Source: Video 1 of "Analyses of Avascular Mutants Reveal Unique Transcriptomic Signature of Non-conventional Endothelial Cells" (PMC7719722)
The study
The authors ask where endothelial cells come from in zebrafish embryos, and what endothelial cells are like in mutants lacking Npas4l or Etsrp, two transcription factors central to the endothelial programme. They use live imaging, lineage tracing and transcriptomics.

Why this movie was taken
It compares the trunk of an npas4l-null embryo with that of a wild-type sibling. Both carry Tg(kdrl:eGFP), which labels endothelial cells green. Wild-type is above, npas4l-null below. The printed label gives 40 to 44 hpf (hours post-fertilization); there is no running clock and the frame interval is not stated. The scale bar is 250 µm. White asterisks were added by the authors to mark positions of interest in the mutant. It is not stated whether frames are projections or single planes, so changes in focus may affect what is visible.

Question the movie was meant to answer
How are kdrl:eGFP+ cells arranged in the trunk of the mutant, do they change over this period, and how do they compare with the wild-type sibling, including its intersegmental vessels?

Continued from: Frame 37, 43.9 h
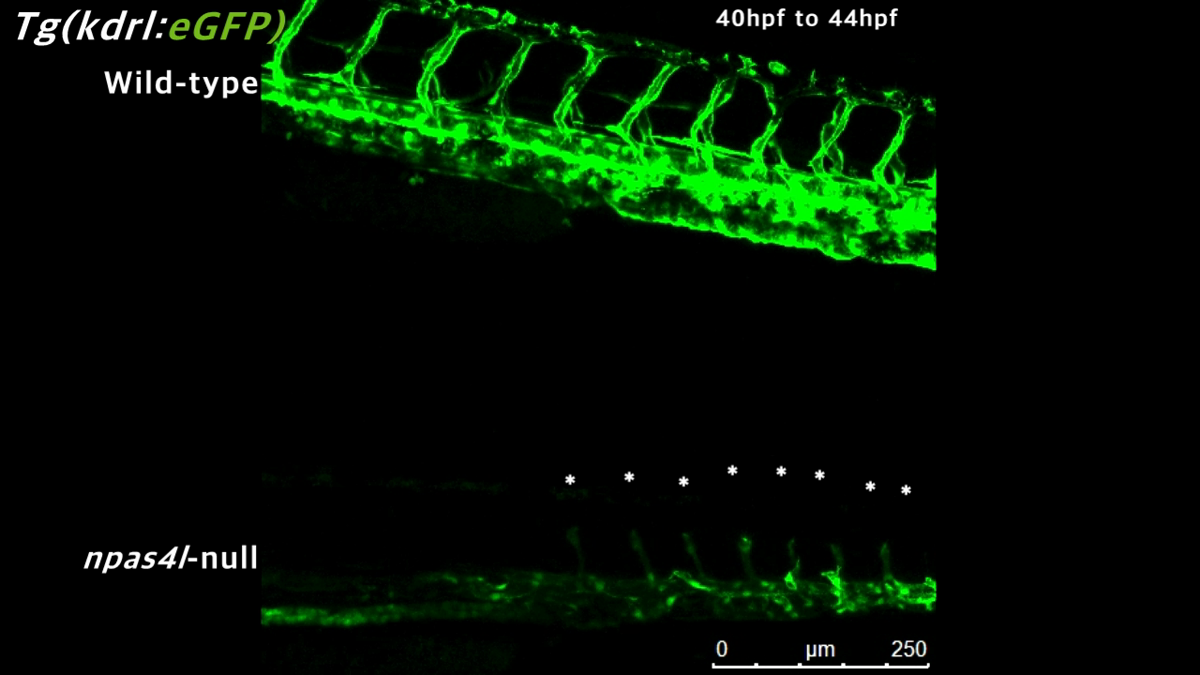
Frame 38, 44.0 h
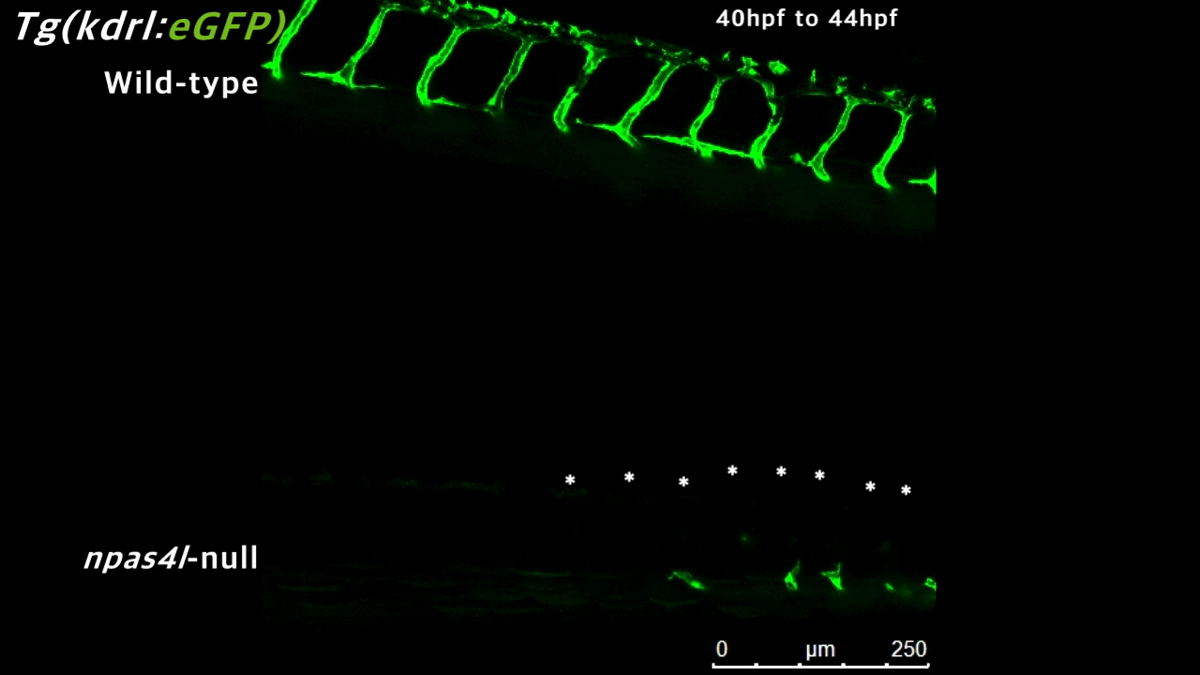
Both embryos almost certainly keep their vessels and cells here. The wild-type sibling's whole axial network and most of the mutant's axial strand vanish together in a single step, which fits a final image covering only part of the trunk's depth, not cell death or regression.

The thinner view separates structures by depth. Each wild-type intersegmental vessel now shows mainly one strand, which supports overlap of left and right vessels, or of a primary vessel and a secondary sprout, as the source of the crossed and paired strands. The longitudinal links are on this same side: one joins the seventh vessel to the eighth, and another joins the third to the fourth. The sixth vessel's spur ends just short of the fifth, so its earlier apparent contact was probably with a strand at another depth or had been lost. The faint mid-height strands are gone, placing them deeper or on the other side.

In the npas4l-null embryo, compact angular kdrl:eGFP+ cells remain at the third, fifth and sixth bases, with smaller remnants at the seventh and eighth. The shafts largely disappear except for faint spots at some tips, clearest at the fourth, so most of each shaft probably lies at another depth or is too dim here. This frame adds no evidence of sprouting, and the arrest conclusion rests on the earlier ones.

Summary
Wild-type endothelial cells had already built a connected trunk network by 40 hpf: axial vessels, a tail plexus, and intersegmental vessels joined by a dorsal vessel. Npas4l is known from other work to start the endothelial programme upstream of etsrp. Its loss left a sparse, irregular axial strand of kdrl:eGFP+ cells and eight short processes at roughly segmental spacing, concentrated toward the tail. Wild-type cells went on extending the network, growing longitudinal strands just above the aorta. The sixth vessel sent a spur toward the fifth from 40.8 h, and the seventh grew processes both ways, reaching the eighth by about 43.1 h. Isolated bodies moved below the anterior trunk from 41.5 to 43.1 h. Mutant cells changed shape too. The fourth process's tip forked by 41.0 h and closed by 41.5 h; the long cell at the third base shortened until about 42.6 h, reached headward by 43.1 h and drew back by 43.7 h. None of this became sustained dorsal growth through 43.9 h. At 44.0 h most axial signal vanished from both embryos at once, best explained by reduced imaging depth.

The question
The movie answers this partly, but the contrast in vessel pattern is clear. At 40.0 h the mutant's kdrl:eGFP+ cells form a thin axial strand with eight unjoined processes, about half the height of wild-type intersegmental vessels; the front of the field has only scattered cells and a ventral band of rounded bodies. The authors' legend calls the marked processes intersegmental vessels, but they were present from the first frame. The 41.0, 42.6 and 43.7 h frames show local shape changes without any being completed, while the wild-type sibling keeps its network joined and adds links. The 44.0 h frame cannot be used to judge loss. One embryo per genotype and a window starting at 40 hpf cannot show how the processes formed, whether they would grow later, whether they carry blood, or whether these cells are truly endothelial.

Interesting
1. The mutant processes hold nearly constant heights, falling from about 58 µm at the first to 35 µm at the eighth as the trunk tapers. They may stop at a shared landmark such as the horizontal myoseptum, or lack growth signalling. I am confident of the heights but unsure of the cause. Marking the myoseptum, imaging from 24 hpf and restoring Npas4l in single cells by transplantation would test this.

2. Several mutant shafts lose about half their signal by 43.7 h, the eighth nearly all, while wild-type intersegmental vessels in the same frames dim little. Bleaching alone therefore explains it poorly, although some wild-type signal is saturated. Cells may be moving within the processes, losing kdrl expression, beginning to regress or leaving focus. Confidence in any one cause is low. Full-depth imaging with nuclear and membrane reporters, plus a death marker, would separate these.

3. Wild-type intersegmental vessels build longitudinal links at two levels: bright strands just above the aorta, joining the seventh and eighth by 43.1 h, and fainter mid-height strands beside the sixth. The upper ones may be cells moving to the horizontal myoseptum, where other work places lymphatic precursors from secondary sprouts (PMC8205915). I am confident of the growth, less so of identity or lumen. Three-dimensional tracking with venous and lymphatic markers, plus angiography, would show what they are and whether they carry flow.

